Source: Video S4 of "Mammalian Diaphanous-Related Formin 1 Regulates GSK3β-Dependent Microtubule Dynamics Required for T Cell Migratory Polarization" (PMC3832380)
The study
The authors compare cells from normal mice and from mice lacking mDia1, looking at cell shape, adhesion, migration and the microtubule cytoskeleton. Most of the work uses T cells; live imaging of microtubule ends was done in mouse embryonic fibroblasts (MEFs).

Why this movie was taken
It is the wild-type (control) member of a pair; the other movie shows mDia1-/- MEFs. MEFs from E13.5 embryos were plated on the integrin ligand ICAM-1 and transfected with EB1-GFP (green), which marks the plus-ends of elongating microtubules. Single view, one colour. Spinning disc confocal, 60x oil objective, 491 nm laser, 0.3 s exposures; stated as 2.98 frames per second over 5 minutes. About half of the file's frames are duplicates, so the true interval between distinct images is uncertain. No clock is printed. X and Y scale arrows are at lower left, but their µm value is hard to read.

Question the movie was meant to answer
How do EB1-GFP-labelled microtubule plus-ends behave over time in a wild-type MEF on ICAM-1?

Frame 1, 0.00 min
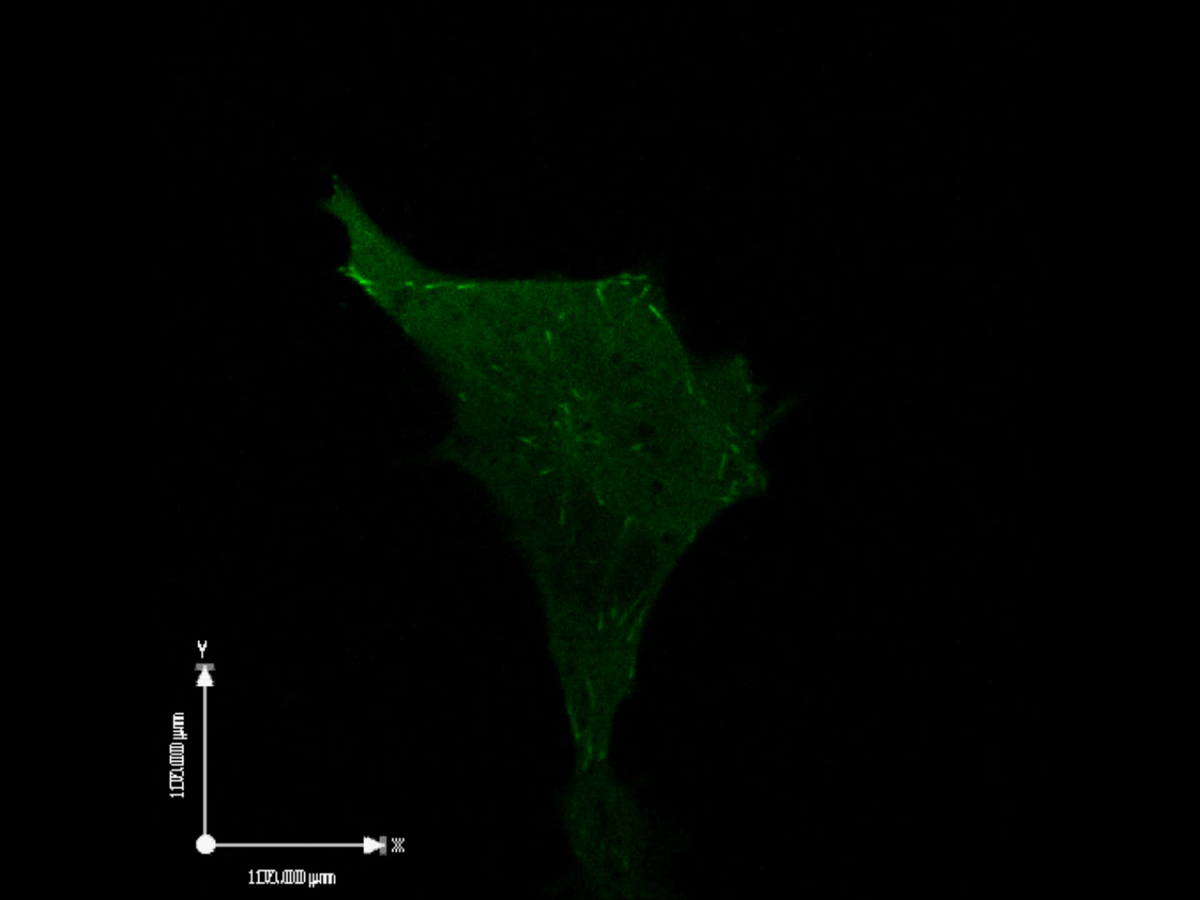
This mouse embryonic fibroblast is extending its microtubules, and EB1-GFP marks the tips that are growing at this moment. EB1 binds the newly added tubulin at a plus-end, where GTP hydrolysis is not yet complete, and is lost as that lattice matures. Each growing end therefore carries a short comet, while paused, shrinking and stable microtubules go largely unseen. The haze filling the cytoplasm is the unbound EB1 pool that exchanges with the tips.

The cell is well spread, with concave edges between its corners and long processes at two ends, a shape that suggests contractile tension between anchored sites. Short comets point in many directions around a spot in the cell body, probably the centrosome. Others lie parallel to the straight upper margin, crowd into the corners and the ruffled side lobe, and line up lengthwise in the tapering process, so microtubules are growing out to the periphery and probably being guided along the edges. A still frame cannot give their direction or speed.

mDia1 assembles actin filaments, and in other fibroblasts it also helps stabilise microtubules, acting with EB1 and APC. This wild-type cell sets the baseline: where tips go, how straight they run and how long they persist with mDia1 present.

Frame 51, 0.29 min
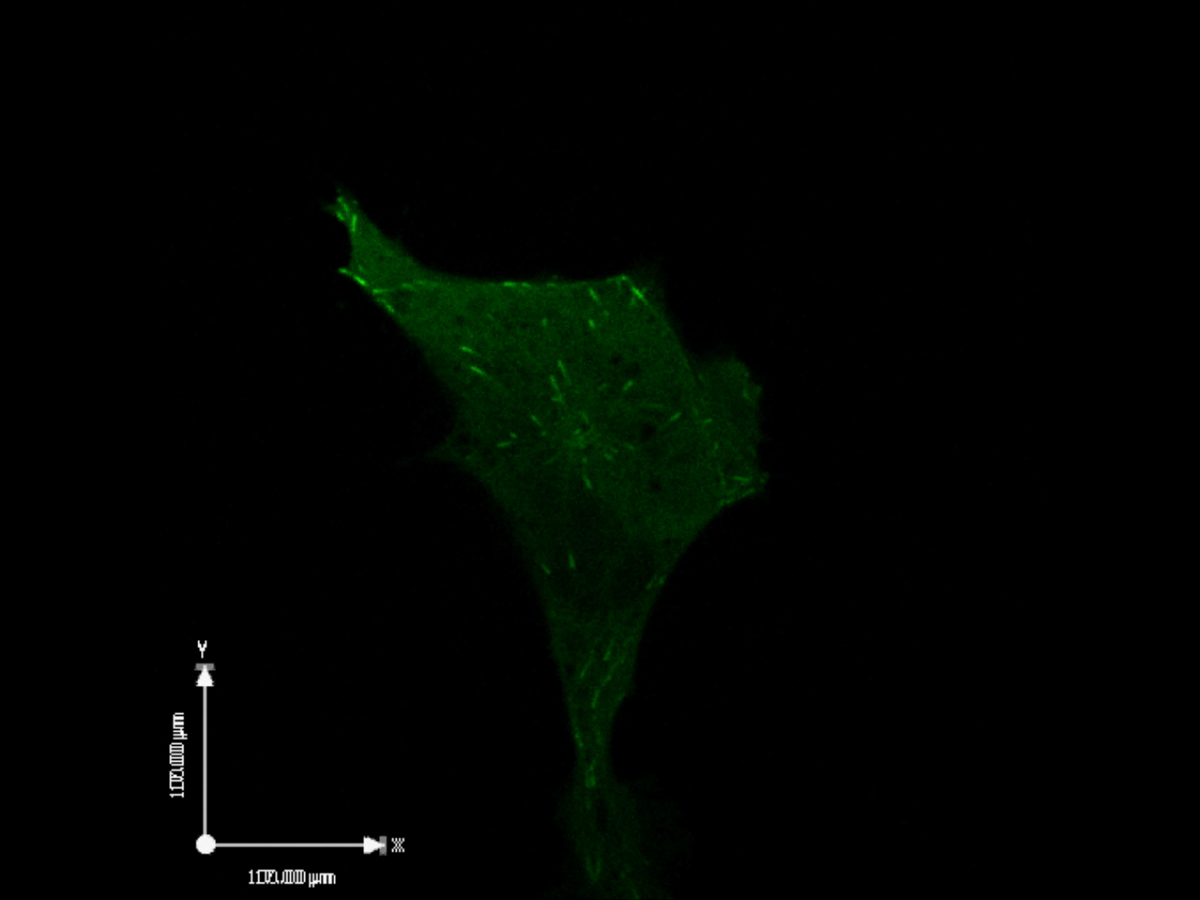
Microtubules are growing outward from an organising centre in the cell body, which now supports the earlier guess that this is the centrosome. EB1 tips emerge there as a starburst of short comets, and several can be followed away from it. Two run almost in parallel toward the base of the upper process, and others head toward the straight margin, on nearly straight paths without losing their EB1, so these ends keep adding tubulin rather than undergoing catastrophe.

At the periphery, tips along the upper margin mostly advance toward the base of the upper process, supporting guidance along the edge. That process had few bright tips at first; now one tip lies along its concave side and several cluster at its end. Comets also appear beyond the neck of the tapering process. Probably actin bundles or earlier microtubules guide them into these extensions, but neither is labelled. The cell outline hardly changes, so microtubules are turning over within a largely stable shape. The uncertain frame interval rules out a reliable growth speed.

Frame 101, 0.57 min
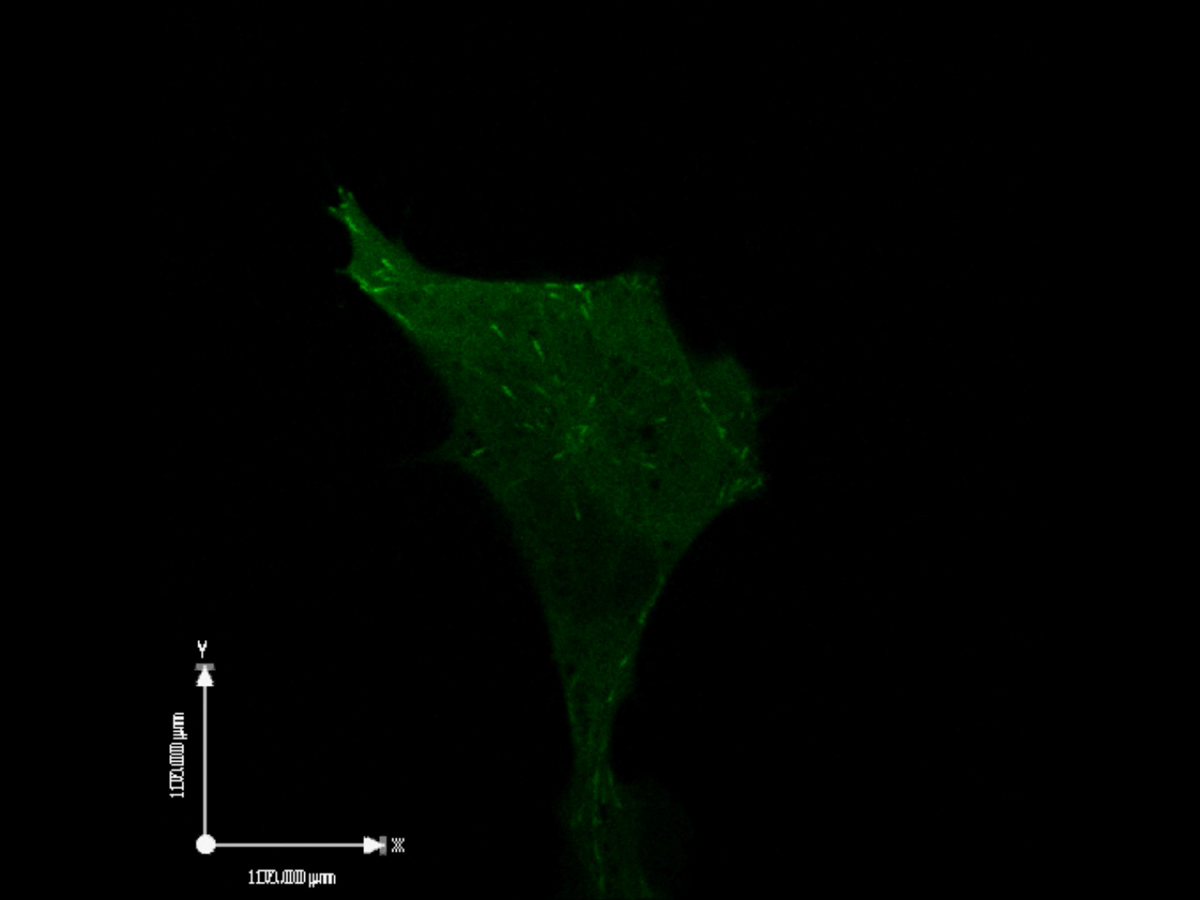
Microtubule ends are reaching the periphery and stopping there, while the centrosomal region keeps sending out new ones. The parallel pair noted earlier advances toward the concave side of the cell but dims before clearly entering the upper process, so that persistence was temporary. These tips probably paused or underwent catastrophe, although leaving the confocal plane would look the same.

Other ends continue. One follows the concave margin toward the upper process, several reach the straight upper margin and some lie along it, and a fresh group has entered the base of the process. The small spike at that base has lost its bright EB1 comet but remains in place, so the protrusion does not need a continuously growing tip over these seconds. Comets also cross in the corner at the far end of the upper margin, then fade there.

Growth looks persistent through the interior and more often interrupted at the edge, as in other fibroblasts. Whether mDia1 contributes to this cannot be told from the control alone.

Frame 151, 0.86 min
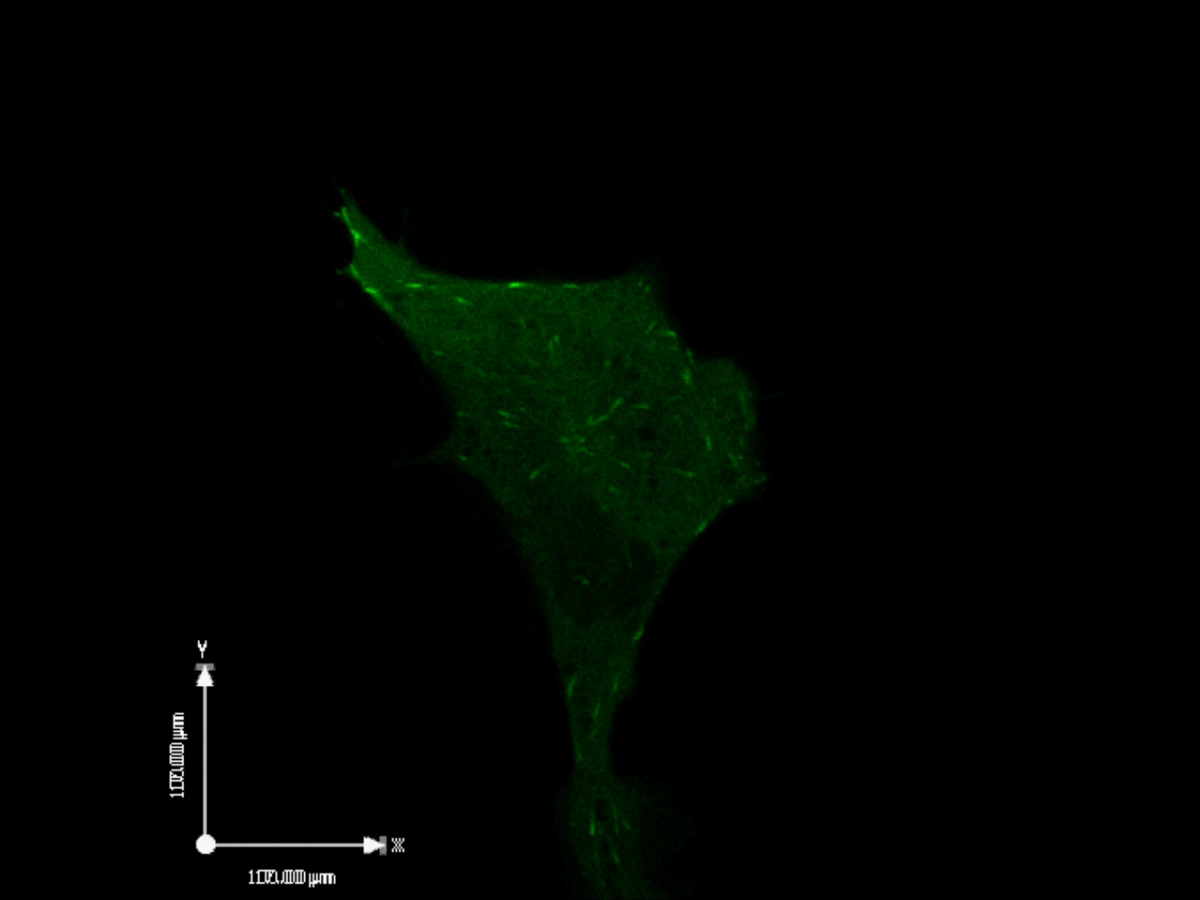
Microtubule tips reaching the cell edge meet different fates, and some turn and keep growing along it. Two tips strike the upper margin steeply; within seconds comets at that spot lie nearly parallel to the edge, and others slide along the margin toward the upper process. So my last note, which had ends stopping at the periphery, was too general. Probably the stiff microtubule bends against the membrane or follows cortical actin cables, which are unlabelled here.

At the small lateral spike, by contrast, a tip slows almost to a halt at its base and dims while neighbours keep moving. That fits a pause as EB1-binding lattice matures faster than tubulin is added; catastrophe could follow but would be unseen.

In the interior, one of two neighbouring tips keeps growing toward the upper process while the other fades, so interruption is not confined to the edge. Another tip grows along that process toward its end, and the centrosome continues to send out new ends.

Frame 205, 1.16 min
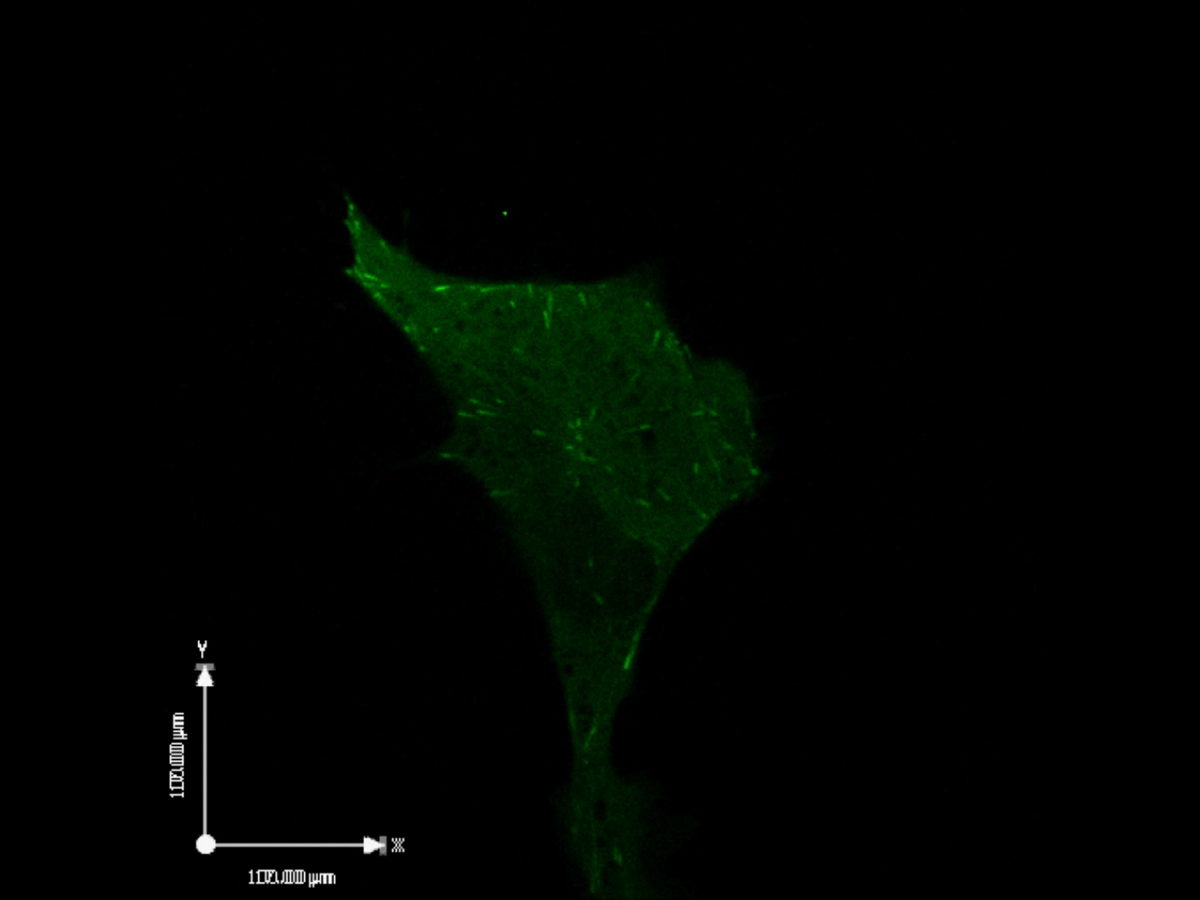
Microtubules continue to grow out from the centrosome toward most of the cell margin, and the pause seen at the lateral spike proves temporary: the nearly halted tip holds there a while longer, then an EB1 comet advances into the spike. That fits a pause with resumed growth, or a catastrophe followed by rescue, though a second tip following the same route would look alike.

Two tips grow steeply toward the upper margin on almost the same line. The first reaches the edge and stays there, still EB1-labelled and end-on, while the second closes in behind, probably guided by the first microtubule or a shared actin track. Other tips slide along the margin into the upper process, where several converge on its small basal spike. The spikes on this process shorten slightly even so, so arriving plus-ends do not by themselves make them extend.

A nearly parallel group advances steadily toward the concave margin above the lateral spike, and another tip does so below it, so long persistent runs remain common.

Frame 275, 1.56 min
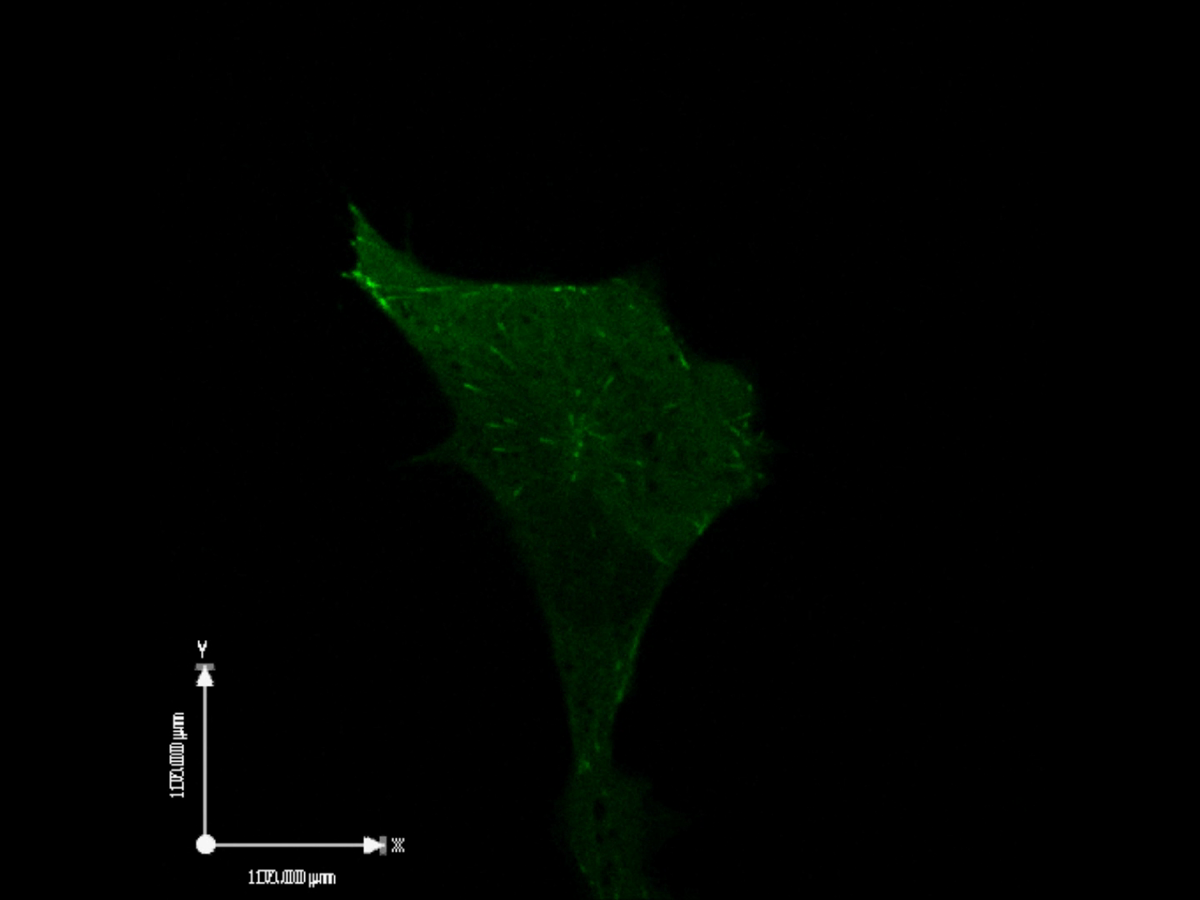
Microtubules keep growing toward the upper process along shared routes, and plus-ends now pile up on its concave side. Successive tips travel from the upper margin along two narrow lines that converge beside the basal spike, where bright EB1 patches collect. The faint signal behind the comets probably reflects weak EB1 binding to bundled microtubule lattice, or tips following closely; an actin guide is possible but unlabelled. The basal spike lengthens slightly while the distal end of the process draws back, so tip delivery and protrusion are matched only locally, if at all.

In the lateral spike, EB1 advances further outward, then dims and disappears while the spike stays. That resumed growth therefore ended in another pause or in catastrophe.

The earlier group reaches the concave margin and fades there, but a new pair from near the centrosome grows toward it in parallel, in nearly equal steps. This replacement keeps the margin supplied. A comet on the inner edge of the tapering process also fades, with others following its path.

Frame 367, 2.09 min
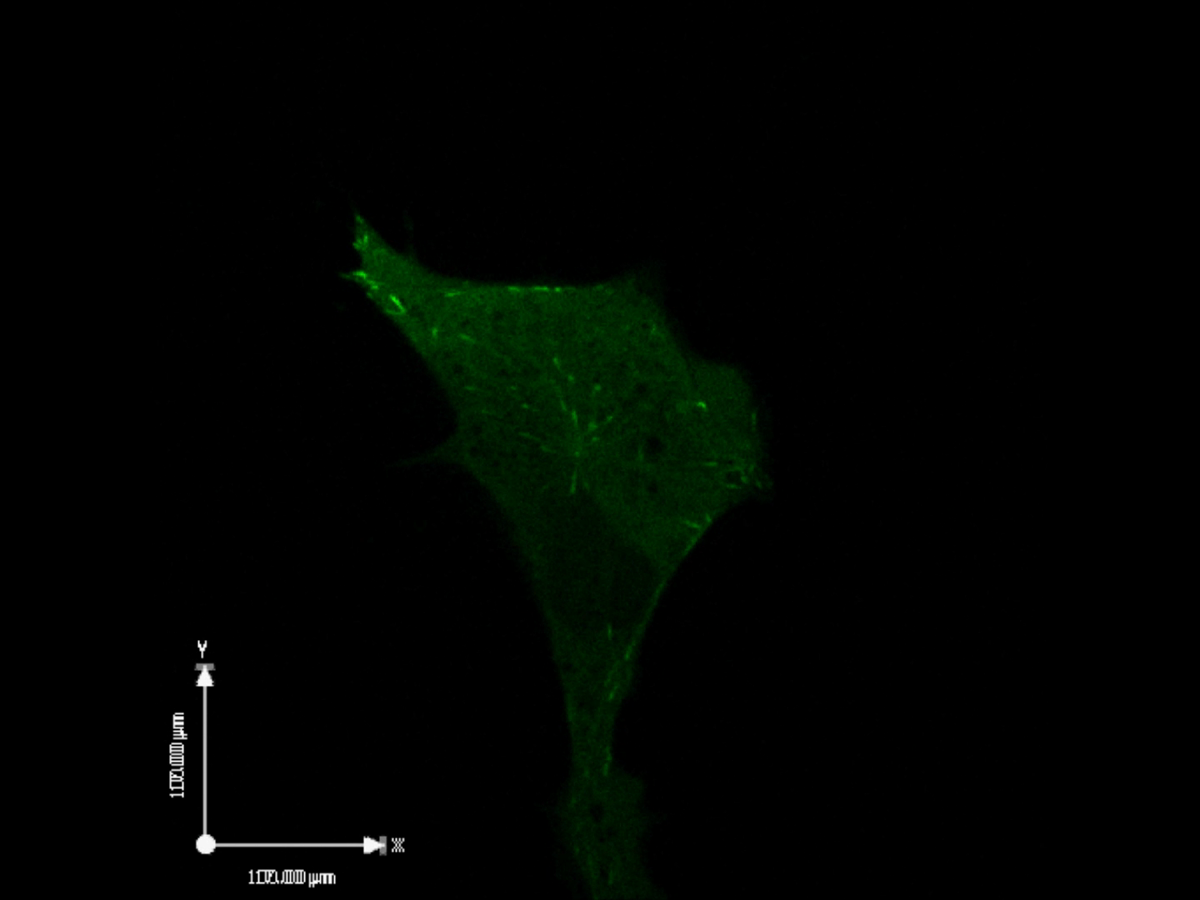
Some microtubules now bend sharply as they grow, showing that the cell edge can redirect ends as well as stop them. Near the concave base of the upper process, a hooked EB1 signal gives way to a short bright patch, then a hairpin with one bright and one faint arm. EB1 fades away from a growing tip, so the bright arm is probably the leading end of a microtubule that met the margin and turned, although two crossing microtubules could look alike. Another tip curves where the cell body meets the ruffled lobe.

The earlier patches on the concave side disperse, and the two faint lines feeding them disappear as new tips arrive along the margin. That favours closely following tips over lasting EB1 binding along a bundle, which I had left open.

The process keeps shortening although several growing ends crowd near its tip, so microtubule delivery does not prevent retraction there. The lateral spike persists without a bright comet, while the centrosome sends successive tips toward the upper margin.

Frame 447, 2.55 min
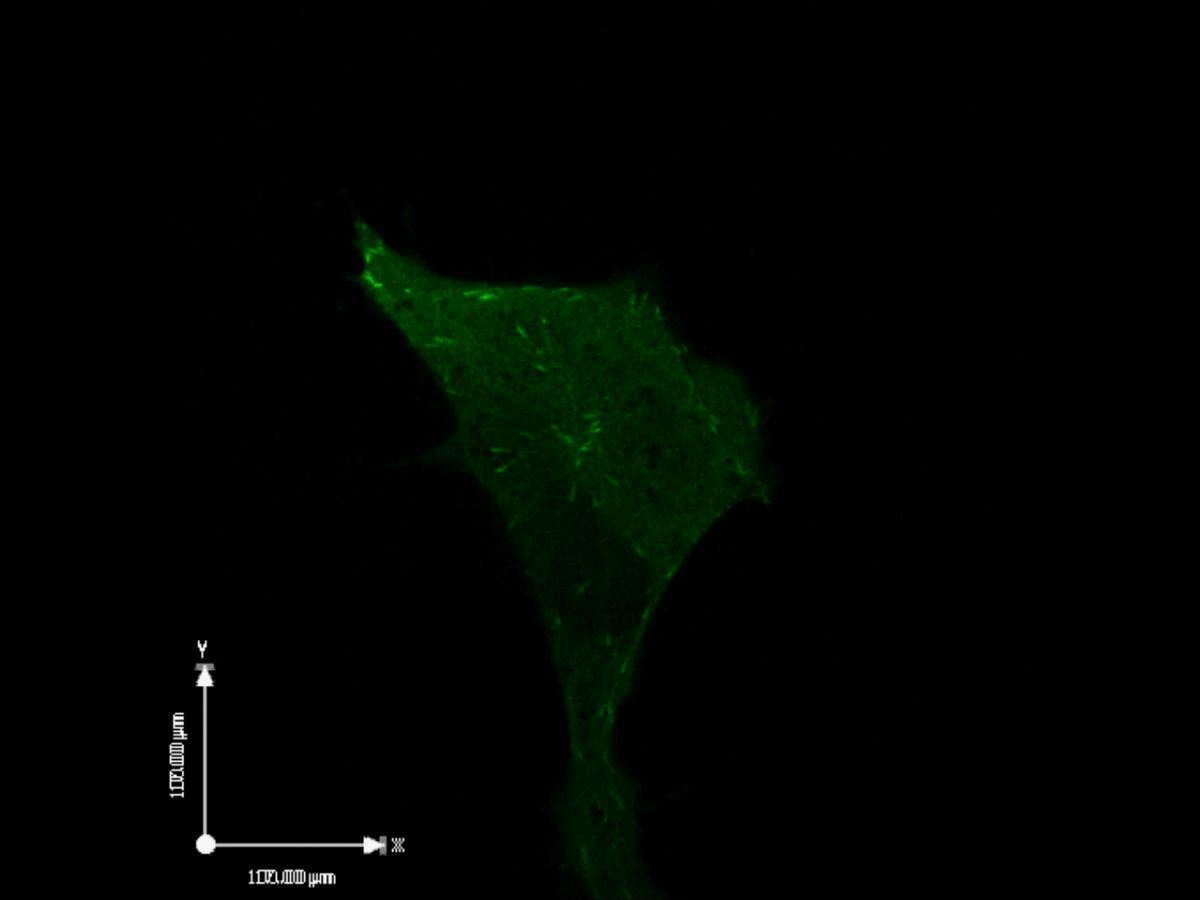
The basal spike on the upper process retracts while plus-ends keep arriving at its base. It is still out for most of the interval, then pulls back within seconds, leaving a stub with a faint thread. Bright EB1 now lines the concave edge beside it, so growing microtubules do not hold the spike out. Actomyosin contraction or loss of ICAM-1 adhesion probably pulls it in; neither is labelled.

The hairpin opens, and its bright arm seems to give way to a comet travelling along the edge into the process. That favours a redirected microtubule over two crossing ones, although comet identity is uncertain across the gap.

EB1 tips along the upper margin slide toward the process in nearly even steps, while others stop end-on in its far corner. Tips around the centrosome look sparse at first, then crowd together, suggesting that microtubule initiation or regrowth is uneven. From there, two tips approach the lateral spike slowly; a third, heading for the margin below it, slows and fades.

